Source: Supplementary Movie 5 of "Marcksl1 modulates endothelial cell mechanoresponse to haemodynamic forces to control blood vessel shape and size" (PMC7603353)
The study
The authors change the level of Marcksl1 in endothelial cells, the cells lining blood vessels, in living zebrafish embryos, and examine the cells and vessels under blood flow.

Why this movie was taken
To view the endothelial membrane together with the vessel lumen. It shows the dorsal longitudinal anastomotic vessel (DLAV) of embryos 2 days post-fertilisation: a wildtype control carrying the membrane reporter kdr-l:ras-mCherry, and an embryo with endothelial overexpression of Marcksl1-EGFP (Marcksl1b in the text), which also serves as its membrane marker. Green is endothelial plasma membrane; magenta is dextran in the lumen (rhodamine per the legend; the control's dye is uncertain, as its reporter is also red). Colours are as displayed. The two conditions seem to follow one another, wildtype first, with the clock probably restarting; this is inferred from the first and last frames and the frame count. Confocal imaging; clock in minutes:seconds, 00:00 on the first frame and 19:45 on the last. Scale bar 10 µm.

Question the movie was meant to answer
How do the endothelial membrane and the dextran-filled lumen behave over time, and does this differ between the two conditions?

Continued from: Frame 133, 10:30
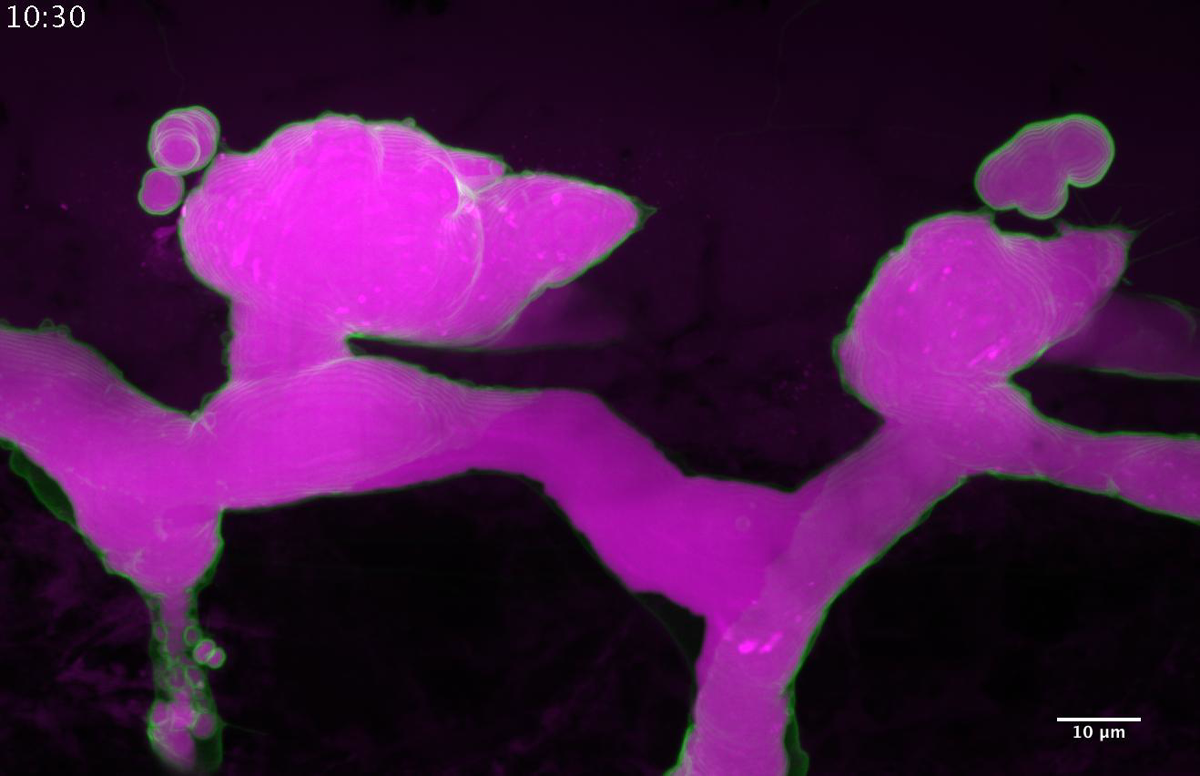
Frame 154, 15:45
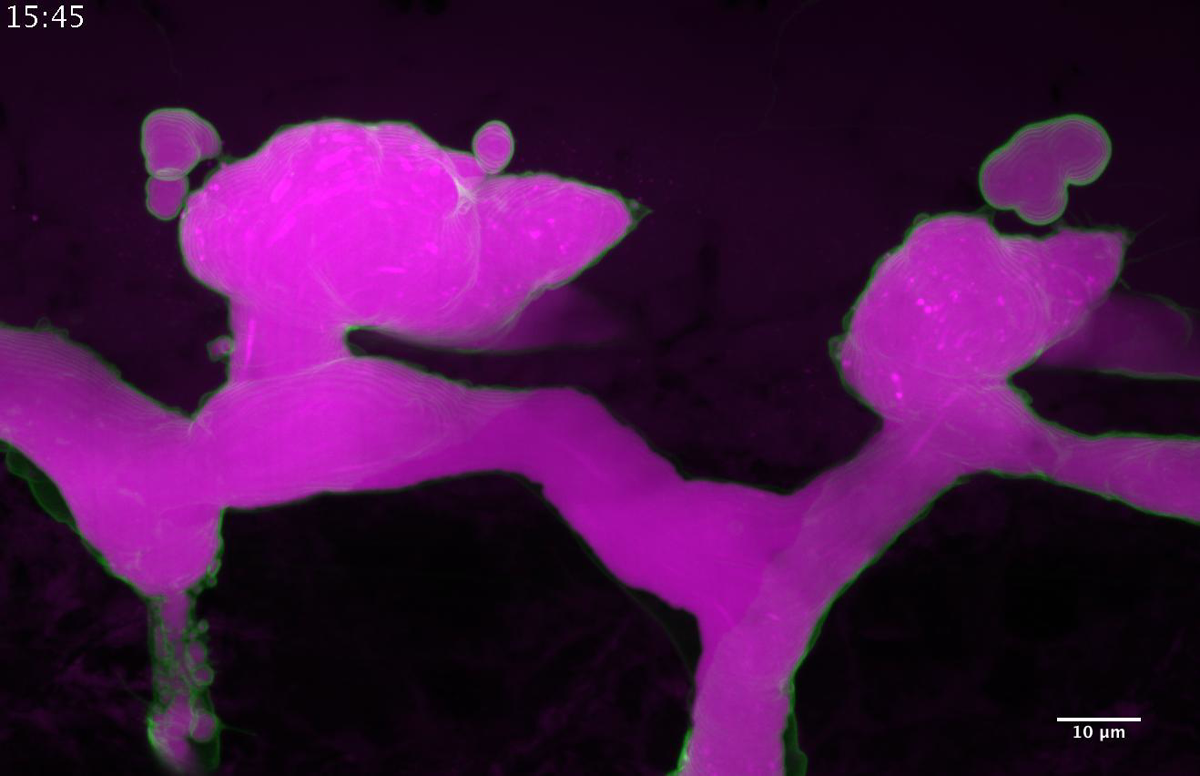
The Marcksl1-overexpressing endothelium keeps failing in new places while the large sacs hold their size, so the instability is recurrent and local. In the cleft between the largest sac's two lobes, a bleb absent at 14:00 is about 2–3 µm by 15:00 and 6 µm by 15:45, filled with dextran; luminal pressure has probably burst through a newly weakened cortex. A bleb that emerges on the sac's neck at 13:45 stays near 3 µm with little dextran. Tiny blebs elsewhere vanish within a minute or two, so some patches recover.

The leak on the largest sac's flank subsides: its plume is gone by about 11:15 and the haze it left slowly thins, as expected if the breach reseals and dextran diffuses away. A fainter, brief puff at 11:30 from the top of the pointed lobe suggests a second weak site.

The older paired blebs now change shape slowly, as does the other sac's terminal bulb. Dextran in the bulb dims while the sac stays bright, consistent with trapped fluid bleaching without replenishment. Bright streaks in the largest sac, its neck and the DLAV suggest contents still move through the main lumen.

The narrow intersegmental vessel's bleb shrinks, leaving small blebs beside a dextran-poor middle that has not reopened.

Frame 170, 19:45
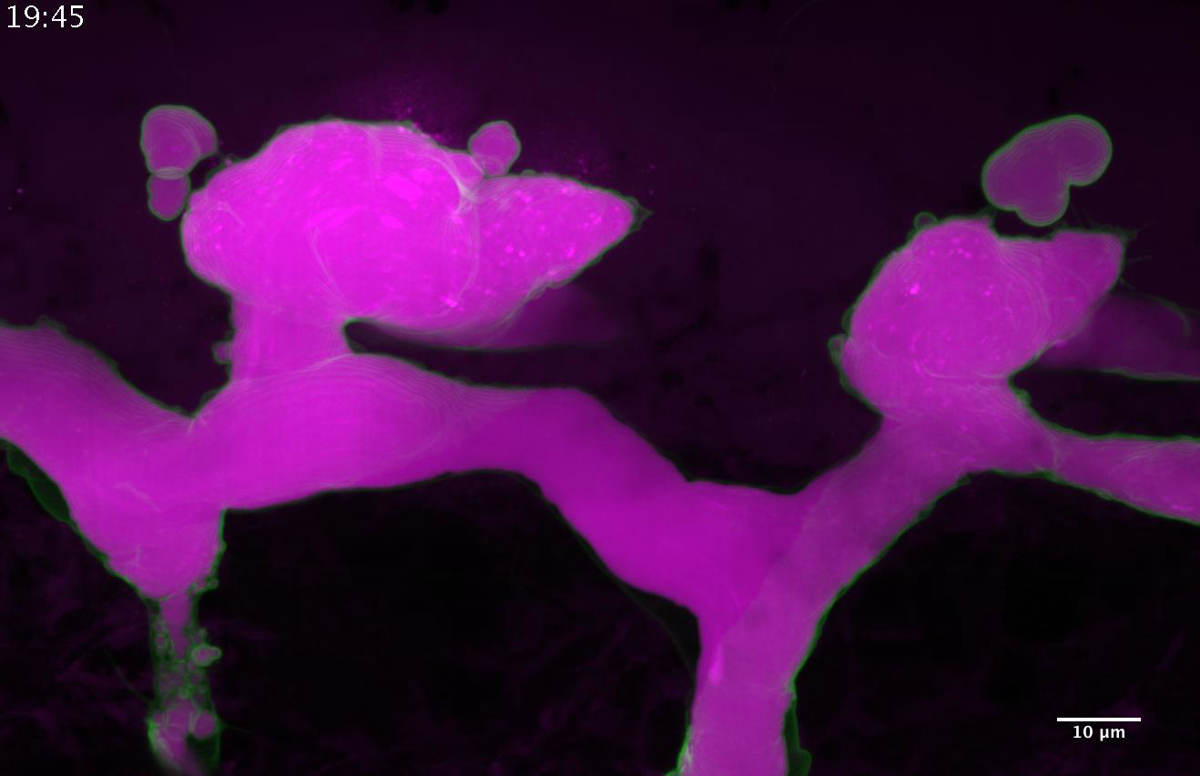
The Marcksl1-overexpressing endothelium probably leaks again, now at new sites. A granular dextran haze appears outside the crest of the largest sac at 17:15, brightens sharply at 18:30, then spreads and persists to the end; a second patch grows over the pointed lobe from 18:00, where a brief puff was seen earlier. Stretched junctions or small membrane ruptures could release dextran that then diffuses away. The sac's outline changes by less than about 1%, so any breach is small or resealing; dextran-bright material passing outside is less likely now that several sites have done this in turn.

The cleft bleb stops rising by about 16:30 and, from 17:00, becomes broader and angular, probably as actin reassembles beneath its membrane. The neck bleb flattens. A bleb about 3–4 µm wide protrudes from the narrow intersegmental vessel by 17:15, then shrinks as another about 3 µm wide forms beside it by 18:30; the vessel's dextran-poor middle remains narrow. The terminal bulb barely changes.

Over similar 20-minute records, the wildtype wall stayed smooth and held its dextran, whereas this endothelium repeatedly blebbed, leaked and partly recovered around stable sacs, consistent with Marcksl1 weakening cortical resistance to pressure.

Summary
Endothelial cells enclose the blood as a thin tube, with cortical actin and junctions resisting outward pressure. In the wildtype embryo this balance held for the full record (00:00–19:45): the DLAV and intersegmental vessels kept their calibre, with no blebs and no dextran accumulating outside. Changes were small: slow, unresolved remodelling at one narrow contact, mainly by 10:30, and a few faint filopodia-like spikes from about 08:00.

In the Marcksl1-EGFP embryo, large sacs were already present at the restarted 00:00, so their origin was not recorded; the largest's outline shrank by only about 7%. Their wall stayed locally unstable. A bleb swelled from 03:30 to 05:15, its neighbour after 08:45, and another in the cleft between lobes from 14:00 to 15:45. A stalked bulb twice renewed itself from its tip before 05:00. Most blebs then plateaued while others shrank, suggesting local cortical weakening followed by repair. Dextran haze appeared outside the sacs in bouts, at 01:00, from 06:15 to about 11:00, at 11:30 and from 17:15. One narrow intersegmental vessel blebbed without reopening.

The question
Endothelial membrane and lumen stay closely matched in both embryos, but their stability differs. The wildtype wall and lumen are nearly static (00:00, 10:30, 19:45). With excess Marcksl1, dextran-filled sacs persist while new dextran-filled blebs form and regress (00:00, 05:15, 10:30, 15:45, 19:45), so lumen shape follows local wall failure, and the wall at times seems to let dextran out.

The movie answers this clearly for these two embryos, but only partly as a test of Marcksl1. It shows one animal each, with different membrane markers and apparently different optical sectioning. A segment with little EGFP stays tubular, supporting a cell-autonomous effect, but some positive stretches do too. Pressure and actin were not measured.

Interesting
Dextran fills blebs on the outer face of the vessel. A cytoplasmic bleb should exclude it, so the lumen itself, bounded by thin endothelium, herniates outward; the movie's own legend describes these blebs as plasma-filled, with apical and basal membranes. In the terminal bulb, each new lobe grew from the tip as the old one emptied, and this stopped as the stalk lost its dextran. Contraction of the older cortex, fed by the sac, could drive it; I am moderately sure. Imaging myosin and actin in such bulbs, with flow stopped, would test this.

One Marcksl1-positive intersegmental vessel stays narrow and dextran-poor, with ring-like internal membranes, beside a ballooned DLAV. Poor perfusion, inward blebbing or failed lumen opening could explain it. The contrast is clear, its cause uncertain. Imaging the vessel from lumen opening, with blood-cell tracking and mosaic expression, would separate these.

Dextran escapes, apparently, at several places on two sacs, once as a plume renewed for almost five minutes at one fixed spot, without the sac deflating. Transient leakage through stretched junctions or resealing tears fits best, and I am moderately sure of leakage but not of its route; heavy illumination could contribute. Fast imaging with two dextran sizes and a VE-cadherin reporter, plus a non-expressing control under the same illumination, would test it.

